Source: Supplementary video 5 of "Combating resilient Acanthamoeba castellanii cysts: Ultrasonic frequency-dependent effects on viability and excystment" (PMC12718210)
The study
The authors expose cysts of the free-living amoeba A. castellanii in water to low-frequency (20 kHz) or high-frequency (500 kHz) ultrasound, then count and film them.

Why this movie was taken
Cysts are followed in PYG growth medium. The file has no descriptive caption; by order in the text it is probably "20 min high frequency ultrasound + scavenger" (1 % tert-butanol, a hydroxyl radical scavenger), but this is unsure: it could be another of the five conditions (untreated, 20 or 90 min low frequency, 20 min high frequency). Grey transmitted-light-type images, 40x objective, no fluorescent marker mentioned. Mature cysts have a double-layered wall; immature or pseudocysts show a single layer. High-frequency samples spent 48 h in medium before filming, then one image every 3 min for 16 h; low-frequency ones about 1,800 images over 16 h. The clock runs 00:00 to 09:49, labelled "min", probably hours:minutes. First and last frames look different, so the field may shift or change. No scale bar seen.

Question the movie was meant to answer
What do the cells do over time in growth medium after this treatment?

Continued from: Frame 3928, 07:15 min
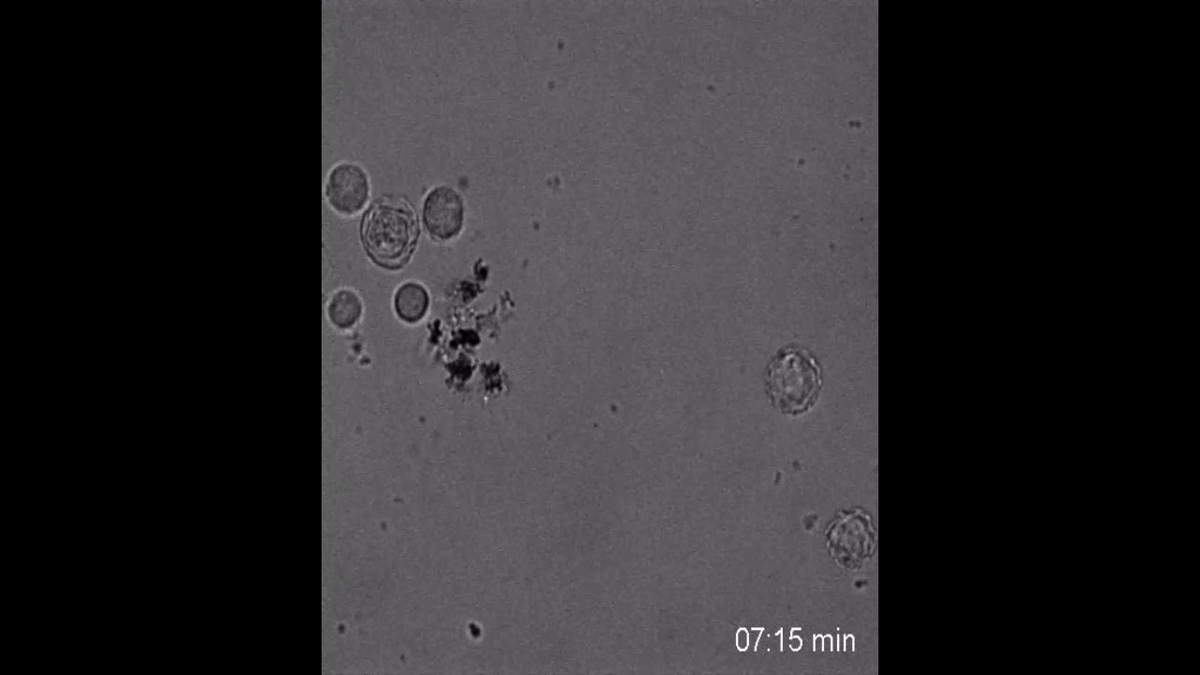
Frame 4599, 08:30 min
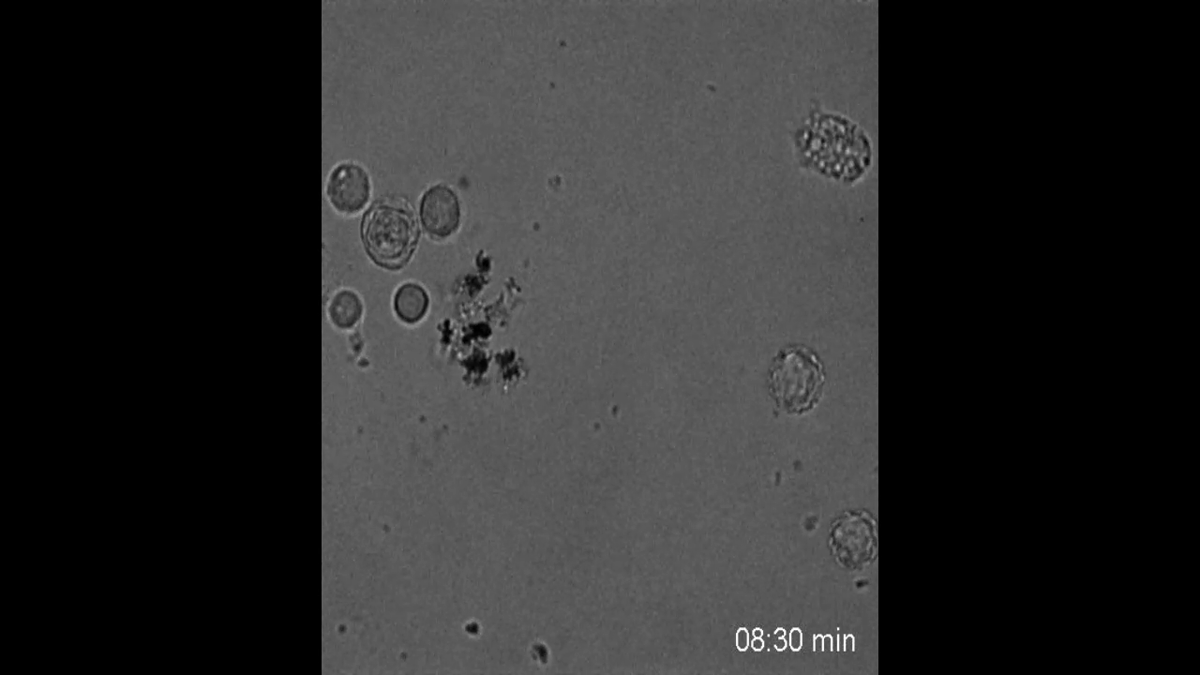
Feeding-form amoebae are active in this medium again: a granular, vacuole-rich body without a cyst wall crawls in at the field margin by 07:44 to 07:46, passes above the mature cysts and leaves by about 07:57. One returns from 08:04 to 08:17, elongated and waisted, then compact, then angular, and an amoeba is back at the margin from 08:19. The reshaping and turning fit actin-driven protrusion with myosin contraction. From 08:27 to 08:29 two granular bodies lie against each other with a boundary between them, so at least two trophozoites are probably present, though a dividing cell is possible. By 08:30 a compact one has a faint, uneven fringe, probably a hyaline lamellipodium with acanthopodia. The bright inclusions are probably food and contractile vacuoles. No pale shell is attached, so this may be another amoeba or the earlier one after shedding it.

The still-closed mature cyst nearby also looks alive. A dark round body inside it grows over two or three minutes and then vanishes, again and again from 07:17 to 07:56, most often about every four clock minutes. It stays in nearly the same place at first and shifts gradually later, while the wall hardly moves. This slow growth and sudden loss is what a contractile vacuole does, and a droplet drifting through focus would hardly repeat it so regularly. No cyst here opens, so the crawling cells probably excysted elsewhere or earlier.

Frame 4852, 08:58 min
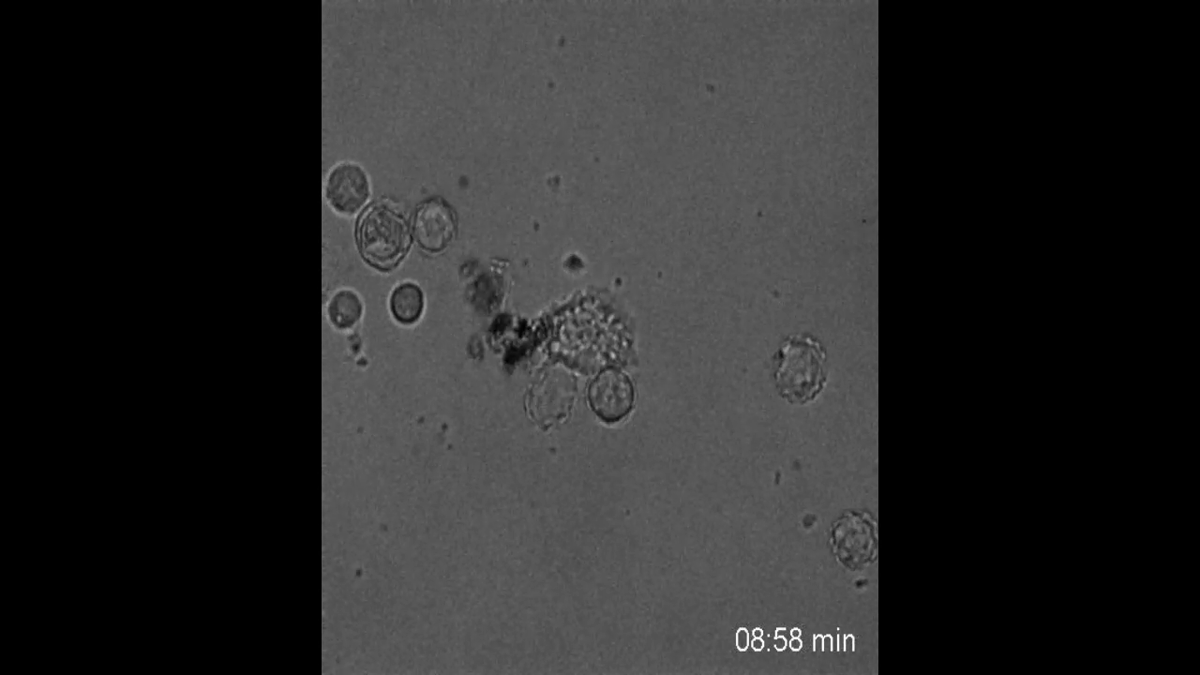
At least two trophozoites are alive here and both are crawling. One enters from the side by 08:43, stretches inward as a long, narrow body until about 08:53, then turns back and leaves by the same side by 08:57. The other enters from below at 08:45 with pointed acanthopodia at its front, carrying a pale shell and a closed round cell. It may be the earlier shell-carrier, now with extra cargo. A granular amoeba also shows briefly near the attached cysts at 08:42. A loose particle drifts the same way as the carrier, so flow may help it, but its ragged front and changing shape indicate active crawling.

At 08:56 the carrier reaches the dark aggregate, which had kept its shape since it lodged, and by 08:58 the aggregate is broken up and drawn toward the contact. Surface adhesion and actomyosin traction are probably pulling it, perhaps toward phagocytosis, though no uptake is visible.

The many-layered cyst and its oval neighbour shift from 08:57, although the amoeba has not touched them, so moving debris or unseen strands probably pull or nudge them. The many-layered cyst's internal pattern, fixed until now, also changes, probably because it rolls. The oval shows a wrinkled outer contour at 08:58, so my single-walled label may have been wrong; rolling or focus is likelier than excystment, as nothing emerges.

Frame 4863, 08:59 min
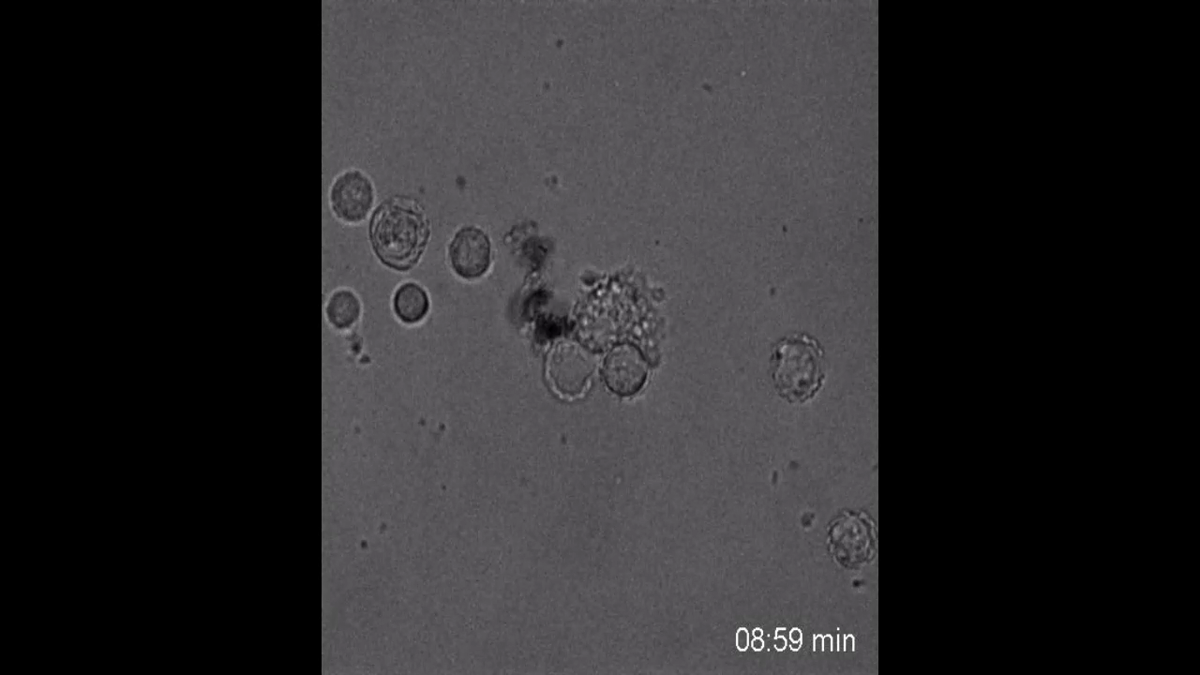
The trophozoite is hauling its surroundings along, strong evidence that it generates traction. The granular cell, pale shell and closed round cell advance together away from the attached cysts. The small particles and mature cysts lying free of it move only with a slight jitter of the whole field, so drift cannot explain the advance. Actin-driven protrusion and myosin pulling against the surface are probably moving the cell, with its cargo held by membrane adhesion. The dark aggregate follows, stretched into a chain still attached at the amoeba's rear. A dark particle now at the margin is probably the one that lay just ahead. Neither is visibly engulfed, so phagocytosis remains a possibility only.

The shell shows a scalloped outer rim around a smooth inner line and almost no granular contents, supporting an emptied two-layered wall. Its round companion stays closed.

The pull reaches the attached group. The oval leaves the many-layered cyst and is drawn about one cyst width toward the amoeba's path, while the many-layered cyst and the oval on its other side lean the same way by a smaller amount. The two ovals just below hardly move, so disturbed fluid is a poor explanation; sticky strands joining this group to the debris chain are likelier, though none is seen. The oval again has one smooth boundary, so the wrinkled contour I noted was probably a rolling or focus effect, and my single-walled label stands.

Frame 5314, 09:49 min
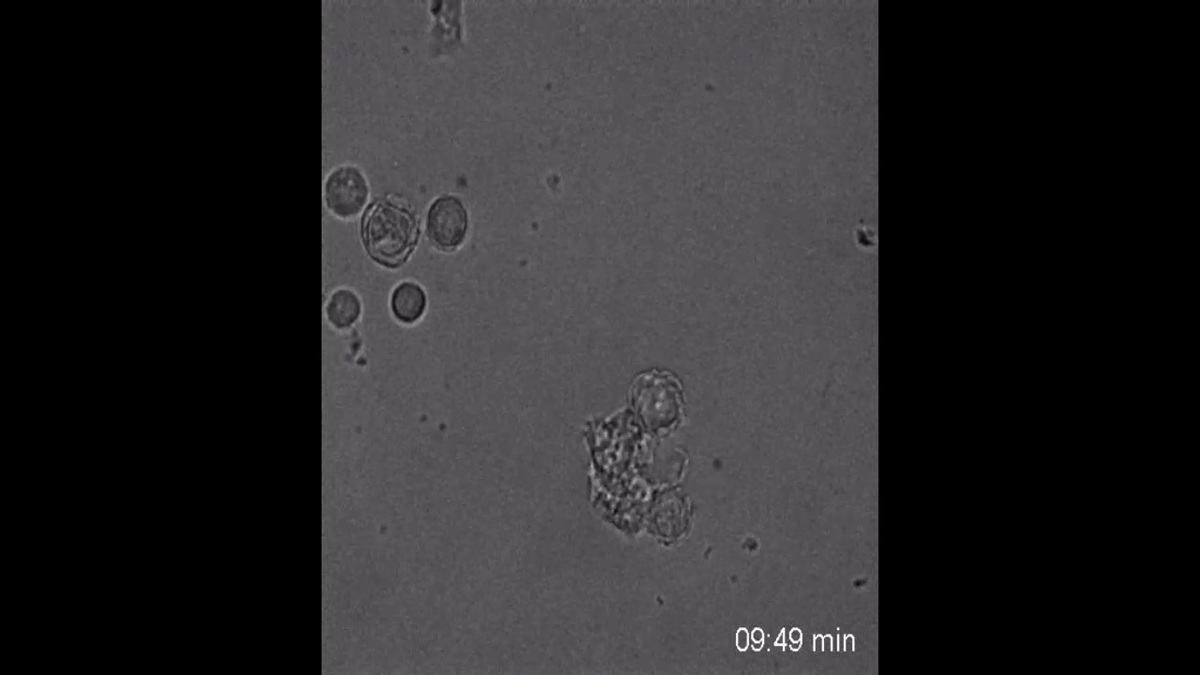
A trophozoite picks up intact cysts and hauls them away. A granular amoeba with a pale shell comes in along the side from 09:39 and lies against the edge cyst by 09:43. By 09:44 it has pulled that cyst inward. At 09:45 amoeba and shell reach the second mature cyst, and by 09:46 that cyst too is stuck to the cell. By 09:49 the amoeba has moved inward with both rumpled, double-contoured cysts and the shell along one flank. A dark particle that lay beside the edge cyst stays put, so flow is an unlikely cause; surface adhesion and actomyosin traction probably do the work. Both cysts stay outside and closed, so this is not phagocytosis yet. One of them is the cyst with the pulsating inner body, so a probably living cyst is being carried.

The first shell-carrier took its shell, round companion and dark aggregate out over the upper margin by 09:12. The amoeba at the cysts may be the same cell returning without its companion, since a granular body beside dark material shows at the far corner at 09:37. Another trophozoite reaches in near the attached cysts from 09:46.

The displaced attached cells spring back by 09:00 to 09:01, the oval coming to rest beside the many-layered cyst but slightly off its old place, as if an elastic tether had let go.

No cyst visibly excysts by the end: some amoebae are clearly viable and one closed cyst probably is, while the other closed cells remain uncertain.

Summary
*Acanthamoeba* survives hardship as a walled cyst and feeds as a crawling trophozoite; excystment links the two. This movie shows both states but not the transition. From 00:00 to about 03:08, every intact cell stays closed: mature cysts with a rumpled ectocyst, and smooth single-walled ovals. Flow moves the loose ones. At 03:09 a granular amoeba enters with a pale shell, probably an emptied wall. It drags a debris clump off an attached oval, reshapes and reverses as expected of actin-driven crawling, then leaves by 03:35. The closed cells again show no opening or pseudopod, but inside one mature cyst a dark round body repeatedly grows and vanishes (clearest at 04:50–04:56 and 07:17–07:56), probably a contractile vacuole. A dark aggregate drifts in by 05:15. Granular amoebae reappear from 07:44, with two probably present by 08:27. One carrying a shell and a closed round cell seizes the aggregate at 08:56 and leaves by 09:12. From 09:43 to 09:46 an amoeba with a shell picks up both mature cysts and carries them inward. Most attached ovals persist almost unchanged in outline throughout.

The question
The movie answers partly. Some amoebae are alive, migrating and exerting traction in growth medium (03:09–03:34, 07:44–09:49), so this sample contains viable cells. Most closed cells stay closed, and none visibly excysts (compare 00:00, 04:46 and 09:49). Staying closed does not mean inert: one mature cyst probably holds a living amoeba, and two measured ovals keep rearranging their contents, whereas the many-layered cyst keeps a fixed interior until it is disturbed at 08:57. Fixed contents may mean deep dormancy or death. The trophozoites arrive from outside the field, so they may have excysted earlier, perhaps during the preculture, or never have been cysts here. One field cannot give a survival rate or show protection by the scavenger. The condition also stays unsure. The picture changes at every clock minute, which fits poorly with 3-min imaging if the clock is hours and minutes. The crawling speed does favour that scale: about one cyst width per clock minute, roughly 15 µm/min if a cyst is about 15 µm, close to the 12 µm/min reported for *Acanthamoeba* [PMC8398851].

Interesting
1. Trophozoites pick up and carry cysts, debris and empty walls outside the cell (03:12–03:16, 08:56–09:10, 09:43–09:49). This could be lectin-mediated adhesion, attempted phagocytosis or incidental dispersal. I am confident of the pickup and carrying, but not of their purpose. Calcofluor-labelled walls in 3D imaging, with mannose competition or actin inhibition, would test it.

2. A closed mature cyst shows a vacuole-like body that grows and then vanishes, most often every four clock minutes at 07:17–07:56, while its wall stays still. In *Colpoda*, contractile vacuole pulsation is the first sign of excystment [PMC4070682]; here it could be early reactivation that stalls, or water balance in an incompletely dormant cyst. I am fairly confident that the cycle is real and less sure that the body is a contractile vacuole. One frame a minute could also miss a faster rhythm. Faster imaging through several focal planes, with changes in osmolarity and following the cyst to emergence, would test it.

3. Three touching attached cells are drawn toward the passing amoeba at 08:59, one by about a cyst width, and spring back by 09:00–09:01, while the ovals just below hardly move. An elastic strand of lysed-cell material or debris probably tethers them, and fluid disturbance is less likely; my confidence is moderate. Staining DNA and polysaccharide, then repeating with DNase or cellulase, would test for a tether.

